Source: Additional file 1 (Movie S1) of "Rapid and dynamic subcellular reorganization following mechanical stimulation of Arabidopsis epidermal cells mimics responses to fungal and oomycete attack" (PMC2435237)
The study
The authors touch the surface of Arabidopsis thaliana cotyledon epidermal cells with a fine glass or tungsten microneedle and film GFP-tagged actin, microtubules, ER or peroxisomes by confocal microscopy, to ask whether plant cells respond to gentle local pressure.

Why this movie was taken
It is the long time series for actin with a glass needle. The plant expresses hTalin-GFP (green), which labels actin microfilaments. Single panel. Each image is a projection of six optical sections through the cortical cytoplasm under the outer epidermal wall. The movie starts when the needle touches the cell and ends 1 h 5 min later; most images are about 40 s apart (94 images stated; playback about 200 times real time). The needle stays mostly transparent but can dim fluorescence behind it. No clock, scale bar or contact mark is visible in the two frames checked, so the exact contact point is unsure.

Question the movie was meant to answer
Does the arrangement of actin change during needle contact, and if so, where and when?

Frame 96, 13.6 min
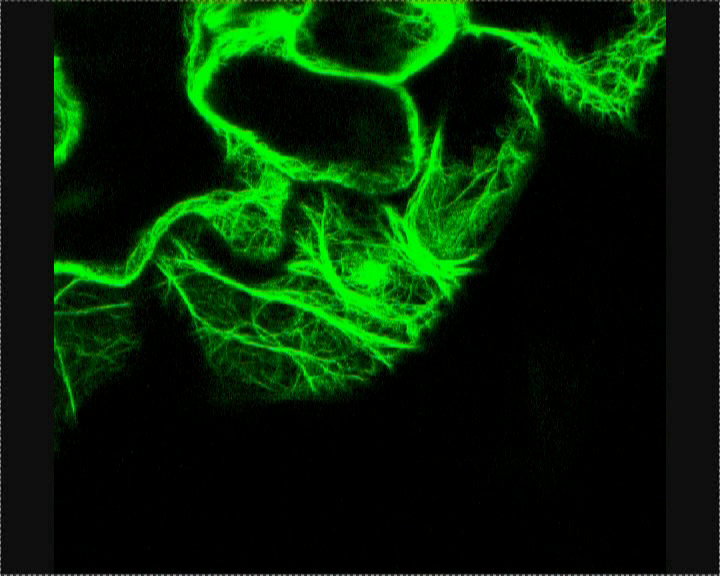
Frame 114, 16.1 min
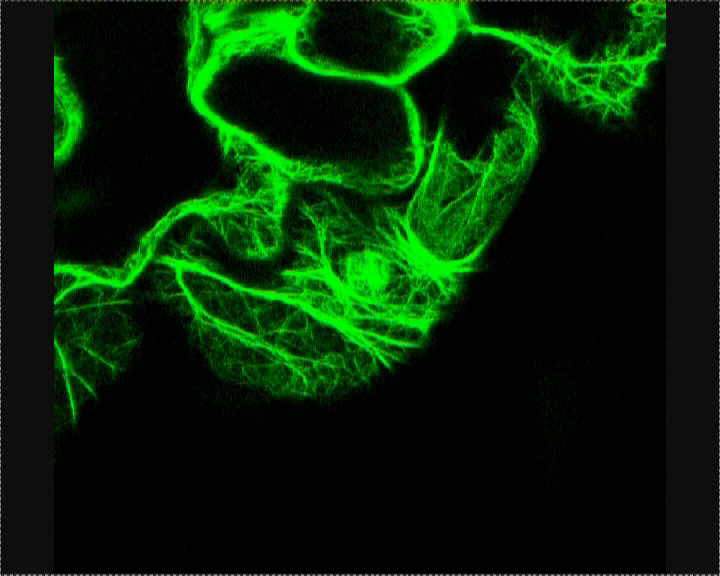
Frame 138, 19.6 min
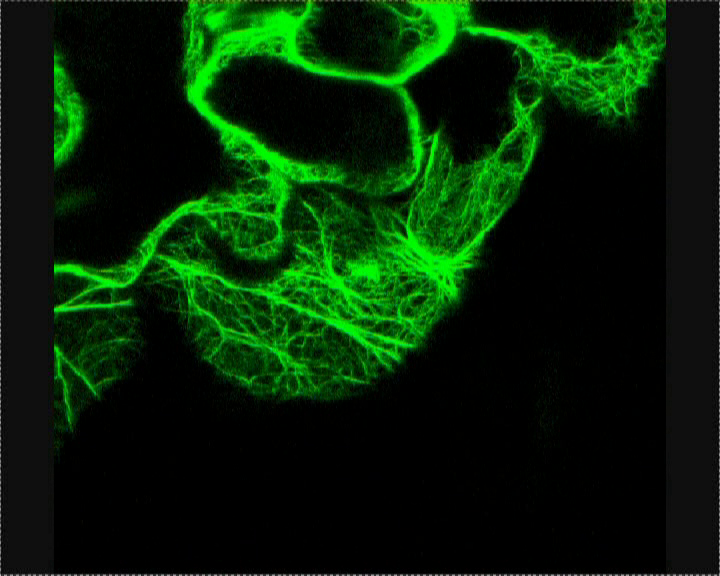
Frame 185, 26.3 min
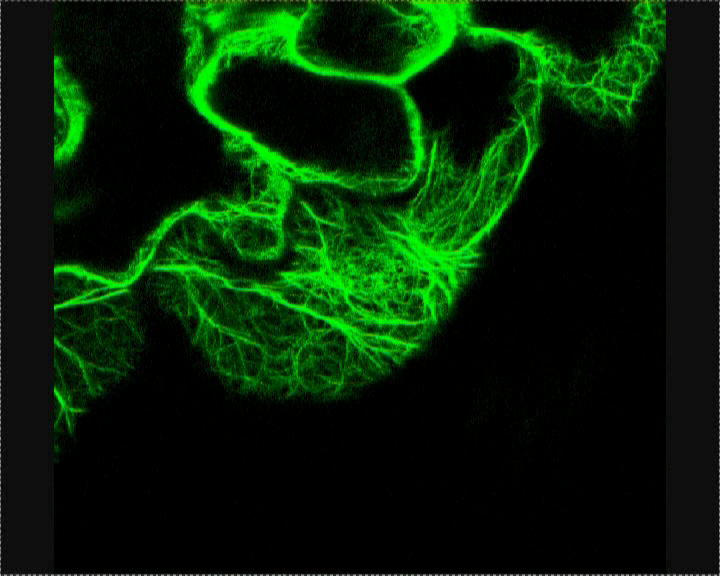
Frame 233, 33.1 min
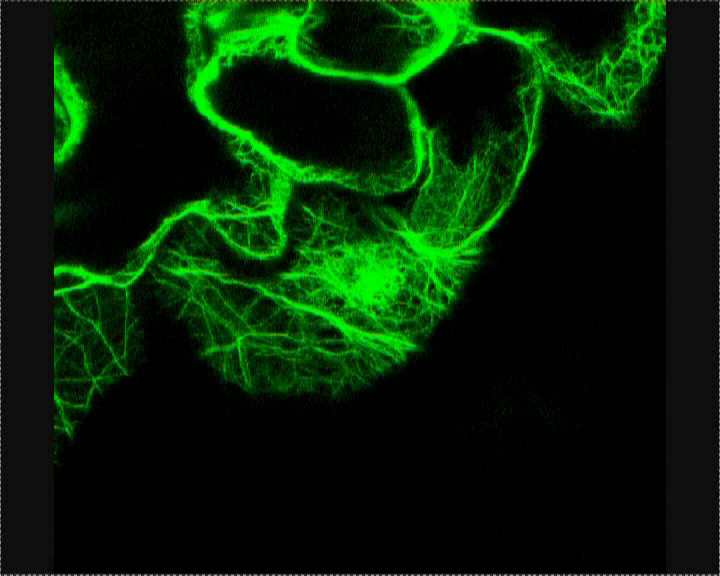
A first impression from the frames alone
The actin patch is largely taken apart and then rebuilt in the same bay. Frames: a solid rounded disc at 18.6 min is reduced to a small remnant by 19.6 min, to fragments and tangled mesh from about 22 to 26 min, and a dense core is back in the same bay by about 29 min. Inference: the cell keeps a positional cue that outlasts the filaments, such as a pressed wall or membrane domain, a calcium or ROP domain, or the needle itself. Alternatives are a needle that briefly lost contact and settled again, a nucleus or other organelle that left and returned, or a focus change. The first disc was smooth and sharp-edged, while the second focus is fuzzy with a radial fringe. The two may therefore be different structures, for example a caged organelle followed by a true cortical patch.

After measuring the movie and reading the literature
Touch-induced actin patch collapses, then rebuilds in place
In one plant cell touched by a fine needle, the bright patch of actin filaments broke up over several minutes and re-formed at nearly the same spot; the paper shows in another cell that lifting and replacing the needle does this, and this movie cannot tell whether needle pressure changed here too.

When a glass needle rests on an Arabidopsis cotyledon cell, actin gathers beneath it. In this movie the patch does not simply grow: it falls apart and comes back. That is one event in one cell. The cause cannot be tested, because needle height was not logged, no nucleus was marked and only projections exist.

The patch core rises from 71 to about 225 grey levels, drops to 132, and returns to 218 and later about 237. Relative to the surrounding ring it goes from 1.54 to 0.93 to 1.66, so the local concentration vanishes. In absolute terms it is the deepest fall and return in the image. As a relative dip it is not unusual: 28% of control boxes do as much, mostly a matter of cables crossing dim areas. The case therefore rests on depth and form. Registration and sharpness are steady and the neighbouring star persists. Matching images to published panels places the collapse at about 14.6 min and recovery at about 22-23 min.

The patch shrinks to a bar, fragments and dissolves into mesh; two clumps then appear and merge 3-4 µm from the old peak. This looks like filaments being dismantled and rebuilt. No displaced disc appears in the imaged layer, though departure in depth remains possible. The first disc was already filamentous, so two separate structures are not needed.

What held the position? The needle is enough. In another cell the paper shows that lifting the needle disperses the patch and touching again restores it within 4 minutes, and in a microtubule movie the bright cloud follows the moving needle. A slackening of pressure could do the same here. The touched cell's outline did swell shortly before the patch faded, but both neighbours behaved alike, so this cannot single out the needle.

The alternative is turnover under steady contact. The paper mentions fluctuating density, but full collapse occurred in 0 of 2 other actin movies, and their partial dips were no larger than ordinary turnover. That lowers the more novel reading.

Fig 2, drawn from this movie, skips from 13:59 to 24:12, and its legend says the patch continued to enlarge for an hour; that is inaccurate for this sequence. My searches found related pathogen-induced patches and an animal actin reset, not this collapse. What is left as new is a single omitted episode. Full-depth stacks with needle force and a nuclear marker would decide.

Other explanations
1. Nucleus or organelle that left and returned (about 10%). For: round, about 10 µm; touch attracts nuclei (source refs 37, 38). Against: it fragments in place; no new round body of that size appears in the imaged cortex; it is filamentous in most images. Departure in depth is untested.
2. Focus or tissue-height change as the sole cause (about 8%). For: outlines of the touched cell and of both neighbours shift together after detrending. Against: sharpness, adjacent bundles and star stay, and the patch breaks up instead of blurring.
3. Bleaching, gain, drift or splice (about 2%). Against: recovery, registration, gain step earlier.
4. Two different structures: weak. The first disc already had filaments and a fringe; S2 panel C is fringed; saturation explains much of the smooth look.
5. Calcium or ROP memory domain: no data.

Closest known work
Nearest: PMC2435237 (opened), the source. Same: dispersal and return on lift and re-touch, fluctuation under contact. New: only the unreported near-total collapse in this one sequence, and its conflict with the Fig 2 legend.
PMC9531028 (opened, passages): actin patches then radial bundles at powdery mildew penetration sites in Arabidopsis, built by ARP2/3 and formins; no collapse-and-return in the passages read.
PMC5140269 (opened, passages): calcium-mediated actin reset in mammalian cells, cortical loss reversed in minutes; different kingdom and whole-cell.

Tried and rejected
Drift, focus loss, bleaching and gain step do not explain the event. Needle shadow as contact gauge: inconclusive. Cell outline as pressure gauge: promising in the touched cell, with the outline leading, but rejected as specific evidence because neighbours behave alike. Partial repeats in S3 and S4: rejected against control boxes. Relative-dip statistic in S1: not exceptional. S3 needle reflection against patch: r -0.75 overall, -0.03 for steps, so shared slow trends only. Displaced disc: none found in the imaged layer.

